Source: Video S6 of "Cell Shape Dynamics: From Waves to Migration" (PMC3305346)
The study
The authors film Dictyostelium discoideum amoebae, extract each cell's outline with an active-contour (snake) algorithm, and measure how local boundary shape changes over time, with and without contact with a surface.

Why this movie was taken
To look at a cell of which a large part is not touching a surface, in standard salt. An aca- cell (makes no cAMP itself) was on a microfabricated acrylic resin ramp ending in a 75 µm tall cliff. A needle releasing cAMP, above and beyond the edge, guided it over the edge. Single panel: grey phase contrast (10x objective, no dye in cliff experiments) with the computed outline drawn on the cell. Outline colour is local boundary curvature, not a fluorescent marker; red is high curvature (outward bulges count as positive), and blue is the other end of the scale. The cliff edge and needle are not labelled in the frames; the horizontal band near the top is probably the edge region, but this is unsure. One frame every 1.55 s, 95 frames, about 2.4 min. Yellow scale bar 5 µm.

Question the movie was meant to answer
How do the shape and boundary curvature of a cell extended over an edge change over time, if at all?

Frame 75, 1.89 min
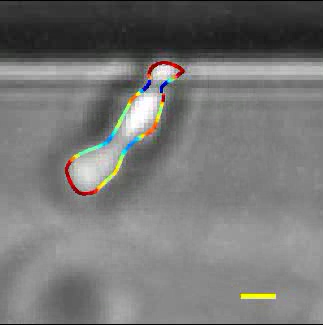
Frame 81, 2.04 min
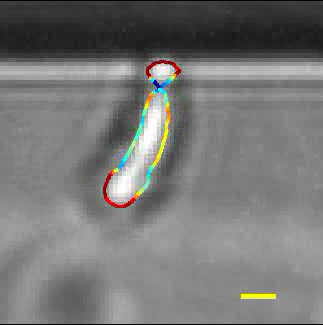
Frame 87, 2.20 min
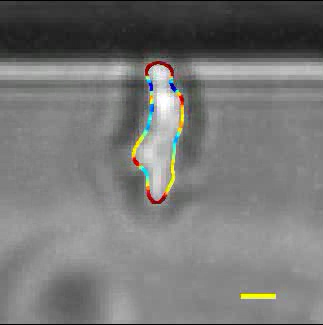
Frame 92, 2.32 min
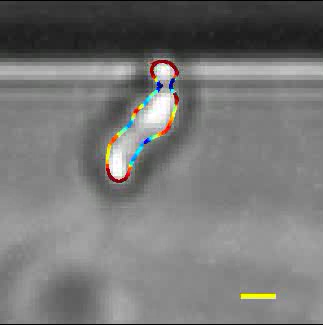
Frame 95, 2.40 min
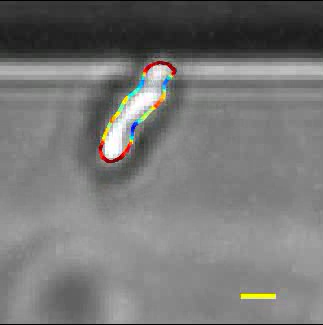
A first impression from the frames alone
A rejected half of a split front becomes a rearward-travelling bulge on a flank with no surface under it. In the frames, the broad dim front at 2.17 min has two corners. By 2.20 min one has become a narrow tip and the other is a hooked side bulge. That bulge is about 10-11 µm from the waist at 2.20, about 7.5 µm at 2.25 and about 6 µm at 2.32 min, while the tip first moves outward, so early foreshortening cannot explain it. Inference: protrusive activity seeds a shape wave that outlives the pseudopod and needs no substrate beneath it. The earlier split near 1.76 min may be a second case. Established: pseudopods can become side bumps that travel rearward. Linking the loser of a split to a wave in a mostly unsupported cell is the part worth testing.

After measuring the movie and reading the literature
A front corner slides back as a bump
In one amoeba hanging over an edge, one corner of a broadened free front slid back along the unsupported side as a bump, which is one more example of travelling shape waves already described, while the idea that the corner was the rejected half of a split remains untested.

What cannot be shown comes first. This is one cell, filmed in 2D phase contrast with no actin marker. Whether the corner was half of a split pseudopod, whether it lost, and what moves the bump are untested.

The bump itself is real. An amoeba held by its rear at a cliff edge broadens its free front at frames 84-86. I re-segmented every frame and followed the left corner to frame 92 in outline and grey image. From a fixed point near the attached head it goes from 15.3 to 7.7 µm, about 52 µm/min, with a pause at frames 89-90. Between frames 87 and 90 the silhouette lengthens from 20.0 to 21.6 µm while the bump falls from 0.64 to 0.40 of the axis. Uniform foreshortening cannot do that, and at frames 87-89 the silhouette is widest at the bump.

Several measurements weaken the first interpretation. The length grows 3.9 µm in one frame at 86-87, too fast for ordinary growth, so the cell is swinging out of plane at the onset and early foreshortening is not excluded. The right flank carries its own rearward peak, 14.4 to 6.1 µm from the waist by frame 93, and the new tip lies between the two. There may be no loser. A broad front at frame 75 left no clear bump.

I found 3 similar episodes in the same movie, hand-picked, one with an ambiguous track. All 4 slopes, 33-62 µm/min, exceed the paper's mean. In other movies nothing was measured: one S5 cell looks compatible by eye, and in one adherent S4 split the lobe gains contact and stays put.

The source paper already reports the class on this cell: curvature waves along the unattached part, 9 in 2.4 minutes at 29±3 µm/min. Figure 3, the cliff figure, shows an earlier wave and plots about 55 s. Wave starts are tied to protrusion in an adherent cell. The nearest other paper, PMC3212573, states that pseudopod tips become side bumps that travel rearward in tail-attached and swimming cells. PMC2668753 describes the fate of split pseudopods, and PMC3770602 shows a projection moving independently of marked membrane.

What is left as new is one traced example joining known facts, its split origin unproven. It is a new case of a known kind and of low interest. A test would need volumetric imaging with an actin or Ras reporter and all fronts scored blind.

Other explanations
(1) Rolling or projected single sheet: about 10% for the whole event, about 40% as contributor at f86-87. For: dim broad front, 3.9 µm length jump in one frame. Against: axial fraction falls 0.64 to 0.40 while length rises over f87-90, which uniform foreshortening cannot give. Roll of a bent or helical body is not excluded; no 3D test exists.
(2) New tip forming between two shoulders, with no loser: about 45% as the detailed geometry, a sub-case of the best explanation. For: peaks on both flanks. Against: the right corner and the new tip are close at f86-87, so the right shoulder may be new. Not resolved.
(3) Passive bend or kink travelling as the cell swings: about 15% as contributor, most after f90. For: S-shaped body at f91-93; at f90 the silhouette on the tip side is still 5.4-6.1 µm wide, so the bulge no longer stands out clearly by width. Against: at f87-89 maximum width is 6.6-7.3 µm, with 4.3-5.3 µm nearer the waist (y 95-105 px) and 3.3-4.4 µm near the tip (y 195 px).
(4) Snake or display artefact: under 5%. The grey image shows the bump in successive frames.

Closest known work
Nearest: PMC3212573 (opened, passages). Same: in tail-attached and suspended Dictyostelium, convex pseudopod tips frequently convert to side bumps that travel to the rear. Differs: about 13 µm/min when tail-attached, no cliff, and the passages read do not single out the losing side of a split.
PMC3305346 (source, opened in part). Same: this cell and its travelling curvature waves. Differs: this event is not named or plotted.
PMC2668753 (opened, passages). Same: fate of split pseudopods; about 10% of splits are Y-shaped with one arm retracting, most are dead-end splits in which the old pseudopod merges with the body. Differs: no rearward bump followed in passages read.
PMC3770602 (opened, passages). Same: lateral projections move backwards on swimming or crawling cells; in a crawling cell the projection leaves the labelled membrane behind. Differs: no split.
PMC12088397 (opened, passages). Model of competing pseudopods; no rearward bump in passages read.
Left as new: one traced example linking a two-cornered free front to a travelling bump, with the link to a lost split unproven.

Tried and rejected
Uniform foreshortening as the whole cause: rejected for f87-90, not for f86-87. The first reader's argument that an outward-moving tip excludes early foreshortening: rejected, as the jump is too fast for growth. Outline artefact: rejected from the grey image. Waist-only distances: unreliable at f89, so a fixed point was added.
Weak tests: the front-width measure is raised by bends and cannot count splits. Tracks and the other 3 episodes were picked by hand from noisy peak lists, not blind. The f69-75 track is ambiguous: the chosen right peak barely moves over f69-71 (13.5, 13.2, 13.5 µm) and jumps to 9.4 at f72, where another peak sits at 12.7; a separate left-flank bump at f70-74 (10.0 to 7.2 µm) is an alternative reading. In f24-26 the followed peak is still the front corner itself. S1 and S7 montages were too sparse.

